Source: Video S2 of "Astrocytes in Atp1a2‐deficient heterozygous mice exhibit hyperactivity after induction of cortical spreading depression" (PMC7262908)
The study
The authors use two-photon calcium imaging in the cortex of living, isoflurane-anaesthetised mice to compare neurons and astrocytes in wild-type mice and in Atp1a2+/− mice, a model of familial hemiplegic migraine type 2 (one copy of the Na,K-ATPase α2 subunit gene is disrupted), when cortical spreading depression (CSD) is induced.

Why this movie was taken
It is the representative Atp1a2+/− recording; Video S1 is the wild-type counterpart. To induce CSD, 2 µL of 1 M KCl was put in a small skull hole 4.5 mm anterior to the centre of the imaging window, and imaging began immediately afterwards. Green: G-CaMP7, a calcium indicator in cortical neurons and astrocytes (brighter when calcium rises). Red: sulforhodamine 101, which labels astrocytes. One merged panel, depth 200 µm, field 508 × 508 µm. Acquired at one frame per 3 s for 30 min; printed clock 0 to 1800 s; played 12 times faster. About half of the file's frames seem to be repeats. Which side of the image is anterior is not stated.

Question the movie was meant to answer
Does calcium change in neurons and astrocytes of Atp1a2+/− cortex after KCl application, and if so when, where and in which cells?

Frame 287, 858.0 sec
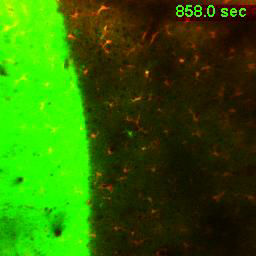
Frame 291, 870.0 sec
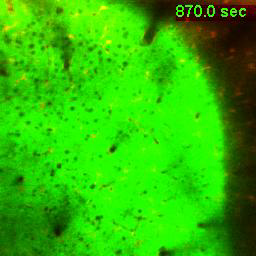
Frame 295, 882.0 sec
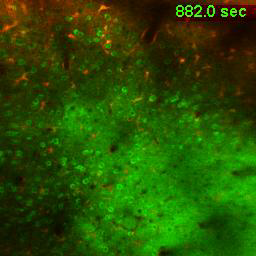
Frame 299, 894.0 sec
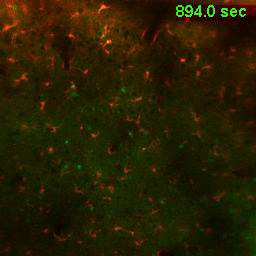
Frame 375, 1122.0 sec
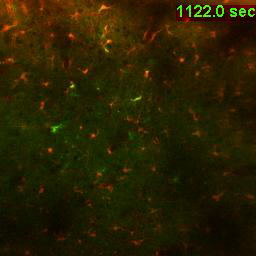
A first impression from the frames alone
The weakest CSD is followed by the earliest and most synchronous astrocyte response. Frames: the third wave is the slowest, has the shortest load and spares a corner, yet about five SR101-marked cells plus smaller patches glow together by 936 s, roughly 60-85 s after it arrived. Strong branching flares came about 230 s after the first arrival (294-312 s) and about 190 s after the second (from 696 s), in one or a few cells. Astrocyte recruitment therefore does not scale with the neuronal calcium load in this recording. Inference: astrocytes may be primed by earlier waves (fuller ER stores, upregulated release, accumulated ATP or glutamate), or a milder CSD may suppress their release machinery less. My notes describe a weaker burst after the third wave in wild type, so weak Na,K-ATPase/NCX calcium extrusion could contribute.

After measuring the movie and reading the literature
Third wave triggers a fast joint astrocyte flare
In one migraine-model mouse, about 16 of 130 marked astrocyte spots glowed together a minute or so after the third and weakest of three spreading-depression waves, against 2 and 5 after the first two, and the single normal-mouse movie showed no such burst.

Spreading depression floods neurons with calcium; later, single astrocytes flare. The first reader claimed that the weakest, third wave in this Atp1a2+/- mouse was followed by the earliest and most synchronous astrocyte response.

The tests that would settle cause or generality (more mutant mice, single versus triple waves, drug or gene block) cannot be run on these movies. What follows is one burst in one animal.

The burst is real. Waves weakened and slowed from first to third. At a matched delay of 66-102 s, 2, 5 and 16 of 130 SR101 spots were elevated after waves 1, 2 and 3. With neighbouring onsets merged, 13 of 33 fell within 30 s after wave 3, more than in any of 5000 shuffles, while waves 1 and 2 looked random. Drift, focus and brightness do not explain it.

One check went against my first measure. When I injected the wave-3 burst after waves 1 and 2, my onset detector found only 5.0 and 8.0 of 17 spots, so onset counts of 3, 8 and 22 overstate the contrast. The level measure found 14.0 and 12.0 of 17, so masking cannot account for the difference.

The claim also needs narrowing. Wave 2 has its own small early group 60-84 s after arrival, wave 1 versus wave 2 does not differ significantly (p 0.23), and strong flares over 40-230 s number 8, 4 and 9. Timing changes more clearly than amount. Part of the earlier onset may follow from the shorter wave, although the first minute after recovery still holds 3, 6 and 17 onsets.

Weakness alone is not the cause: wild-type waves weaken too, yet 3, 1 and 3 of 107 spots respond. Priming by stores, ATP, glutamate or poor calcium extrusion is inference, and the genotype link rests on one movie each. A one-off cluster is a serious rival.

The paper pools periods and drops 90 s either side of each wave, which removes 23 of 43 post-wave-3 onsets. Its example traces, apparently this recording, show the cluster unremarked; Fig. S3 splits by period only for minimum and slope.

The nearest paper I opened describes post-wave astrocyte oscillations as non-synchronized, about 184 s late. What is left as new is a single early, co-timed burst after a third closely spaced wave. Re-analysing the existing mice with the excluded windows restored would test it.

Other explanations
1. One-off clustering or network coupling of the usual post-CSD activity in this genotype (30%). For: n = 1 burst; spots may be coupled; the shuffle treats them as independent. Against: synchrony survives merging of neighbours (13 v 6.65) and level counts agree.

2. Fixed delay after local recovery, wave 3 being shorter (12%). For: delay from recovery is 36-54 s at most spots, versus 48-66 s after wave 2; onsets coincide with the end of the green dip after waves 2 and 3. Against: in the first 60 s after field recovery, merged onsets still number 3, 6 and 17.

3. Masking by neuronal glow after waves 1-2 (3%). For: the onset detector is partly blinded (5.0 and 8.0 of 17 injected spots). Against: the level test would have seen 14.0 and 12.0 of 17, yet 2 and 5 spots were elevated in all; dark frames agree.

4. Focus, blood-volume or display artefact (2%). Against: stable red pattern, drift <=1.3 px, single spots rising >100 grey levels.

5. Neuronal signal (3%). Against: the bright flares sit on branching SR101 cells; neuronal rings fade by 900 s. Small patches could be neuropil.

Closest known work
Nearest opened: PMC8037646 (keyword passages). Same: SR101-labelled mouse astrocytes, KCl-evoked waves, a late astrocyte calcium phase after the wave. Differs: that phase is 183.64 +/- 89.21 s late and non-synchronized, with SDs 15-20 min apart; passages read do not compare astrocyte activity by wave number. Left as new: one early, co-timed burst after a third closely spaced wave in a mutant mouse.

PMC7262908 (source, opened): more active astrocytes per mutant mouse, pooled; the burst appears in its example traces.

Abstracts only: PMC4967947, PMC3121757, PMC7274778, FHM2 clearance or uptake defects and CSD susceptibility; PMC13461163, sodium-calcium exchanger in stroke SDs.

Searches on repeated waves and priming found no match; search covers titles and abstracts of open papers only.

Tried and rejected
- High-pass pixel counts with a global baseline: dominated by slow cells and residual glow.
- Onset counts as the main measure: demoted after the injection test found 5.0 and 8.0 of 17 spots after waves 1 and 2; replaced by level counts.
- Progressive rise over all three waves: wave 1 v 2 not significant, p 0.23.
- Weak wave as sufficient cause: wild type weakens without a burst.
- Drift or focus artefact: rejected.
- New population recruited by wave 3: 5 of 17 burst spots had not fired before, 12 had.
- Overall more strong flares after wave 3: 8, 4, 9 over 40-230 s, so not clearly.

